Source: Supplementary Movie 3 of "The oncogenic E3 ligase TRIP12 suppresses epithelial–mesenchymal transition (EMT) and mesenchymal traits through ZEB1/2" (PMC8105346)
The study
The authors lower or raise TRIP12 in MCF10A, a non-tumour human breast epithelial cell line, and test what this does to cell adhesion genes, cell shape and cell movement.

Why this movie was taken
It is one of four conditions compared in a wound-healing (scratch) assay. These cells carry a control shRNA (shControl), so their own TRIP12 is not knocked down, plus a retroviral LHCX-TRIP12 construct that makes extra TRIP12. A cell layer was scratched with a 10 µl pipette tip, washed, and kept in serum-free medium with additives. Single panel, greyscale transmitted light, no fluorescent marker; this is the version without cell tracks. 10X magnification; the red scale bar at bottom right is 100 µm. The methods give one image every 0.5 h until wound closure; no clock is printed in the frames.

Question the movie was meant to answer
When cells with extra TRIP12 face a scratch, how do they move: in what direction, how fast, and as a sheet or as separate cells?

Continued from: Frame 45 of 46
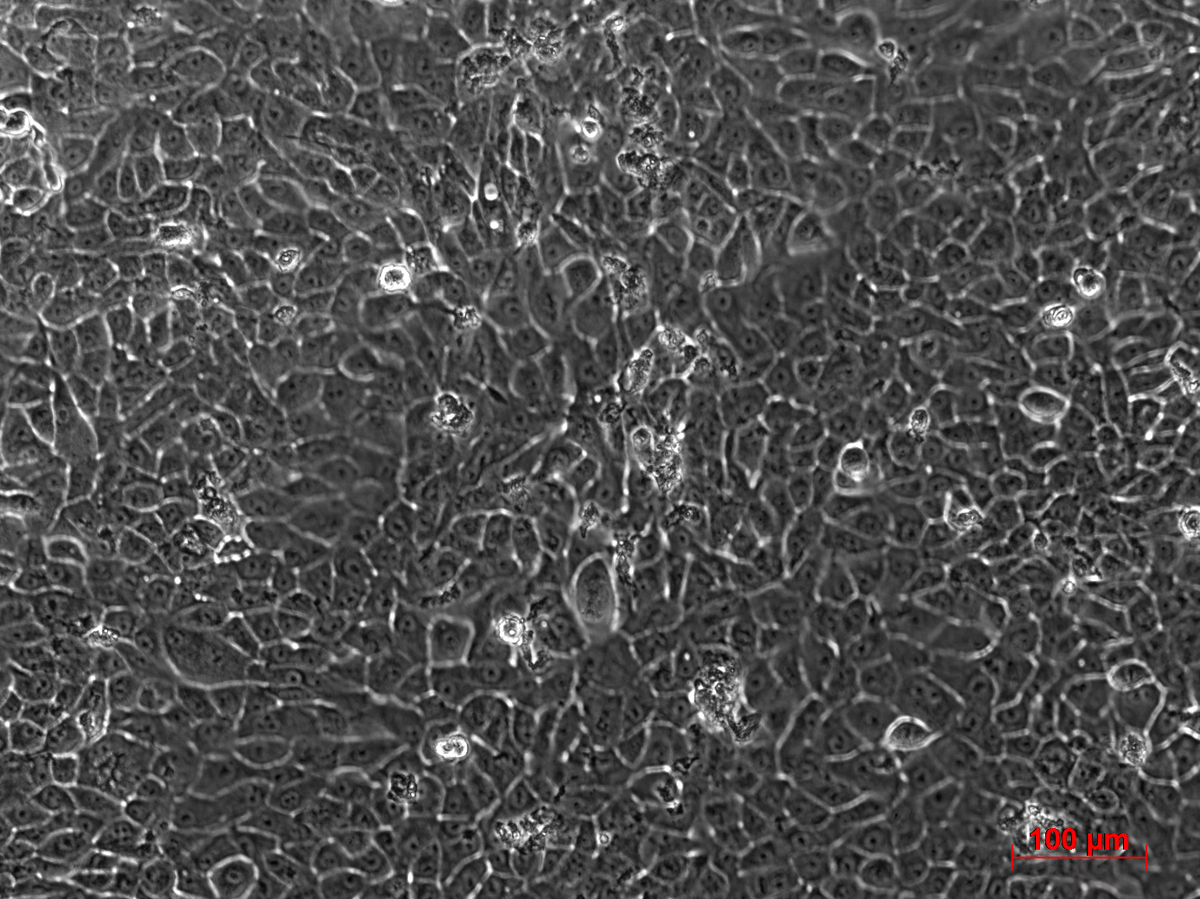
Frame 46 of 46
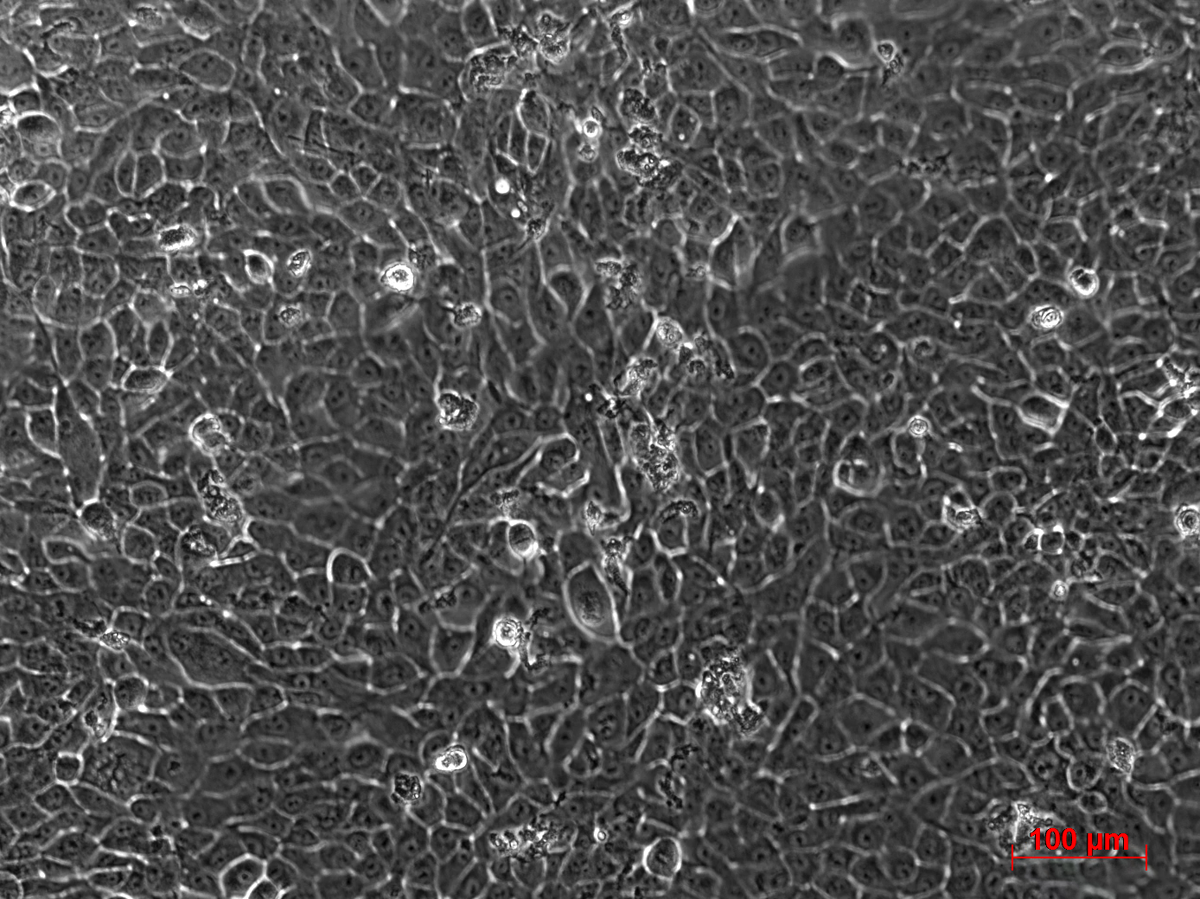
The closed layer now mostly exchanges shape within itself, although a weak inward flow persists behind the seam. In this half hour most tracked patches on both outer flanks still moved toward the seam, by only about 2-3 µm, while cells and a clump beside the lower seam stayed put or drifted a few µm outward. Opposite flanks moving toward each other cannot be random jostling, so some residual polarity or tension probably remains. The former oval cell is now more angular, about 40 by 56 µm, with neighbouring borders meeting its corners. That suits a cell fitting back into the sheet, though its rim is still raised and junctions are not visible.

Elsewhere, several cells rounded up with bright edges, including one beside the seam, while others that were rounded flattened. Some may be entering or leaving mitosis; transient crowding also fits.

Over roughly 22.5 h at the stated interval, cells with extra TRIP12 closed the wound, by about 17 h and mainly as linked sheets, then repacked. A minority crossed alone, faster but poorly directed and often reversibly. Only the companion conditions can show which of this TRIP12 causes.

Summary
MCF10A cells crawl by pushing out lamellae and gripping the substrate, while junctions probably pass pull to their neighbours. Times assume one frame per 0.5 h. At 0 h the scratch left a cell-free gap of about 700 µm. By 2 h scattered edge cells were leading, one margin well ahead. From 2.5 to 12 h pioneers stretched out, and several broke loose to crawl alone, turn back or touch a margin again, while the sheets behind advanced more slowly. The sheets met in the upper wound at 13-13.5 h, then closed the gap around that bridge. Converging sheets and broad crawling cells filled the last pocket by 17 h. Followers kept flowing inward, compressing cells at the seam and, after about 19 h, displacing its lower part sideways. By 22.5 h the flow had faded to about 5 µm/h but still pointed inward, slender cells were mostly polygonal, and the layer was cobblestone again. Junctions, actin and TRIP12 itself were not visible, so the molecular links remain inferred.

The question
Partly answered. Cells with extra TRIP12 moved mainly as linked sheets toward the facing margin (frames 14-35). Each margin averaged about 20-25 µm/h, slower early and faster, though unevenly, after frame 18. A minority separated (frames 7-33), crawling at roughly 120-180 µm/h in their faster intervals, and up to about 250 µm/h on breaking loose, but turning often; one covered about 200 µm for about 85 µm net (frames 11-14). Several touched or rejoined a margin, sometimes briefly. In the paper's companion movies, the vector control also closed as a sheet, from a similar gap and in about 16 h, with pioneers mostly on tethers; TRIP12-depleted cells crossed largely as scattered single cells, with bare substrate still between them at 18 h. Extra TRIP12 therefore looks much closer to the control than to depletion, with no obvious gain in speed. One field per condition cannot show whether the few detached cells here reflect TRIP12; that needs replicate wounds and cell tracks.

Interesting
1. Detachment was reversible: cells left, touched a margin for 0.5-1 h, then left again or merged. Junctions may form but mature slowly. The behaviour is clear, the cause uncertain. Test with live E-cadherin imaging, comparing contact lifetimes with and without extra TRIP12.

2. A seam cell, probably the former leader, rounded by about 17.5 h, stayed single for at least 2.5 h, then respread to about 40 by 56 µm. Temporary lifting by crowding fits. Failed division is a low-confidence guess: no metaphase plate was seen, and its large size is no evidence, because the leader was already broader, with a similar granular interior, before rounding. Test with labelled histone and a membrane marker, counting nuclei afterwards.

3. Inward flow outlasted closure by at least 5 h, falling on the outer flanks from about 10-13 µm/h at 18-20 h to about 4-6 µm/h at the end, as cells became polygonal. Stored tension or persistent polarity could drive it, with crowding slowing it. I am confident of the flow, because both flanks moved toward each other, but not of its driver. Test with velocity mapping, laser cuts at the seam, and Rac or myosin inhibition just after closure.

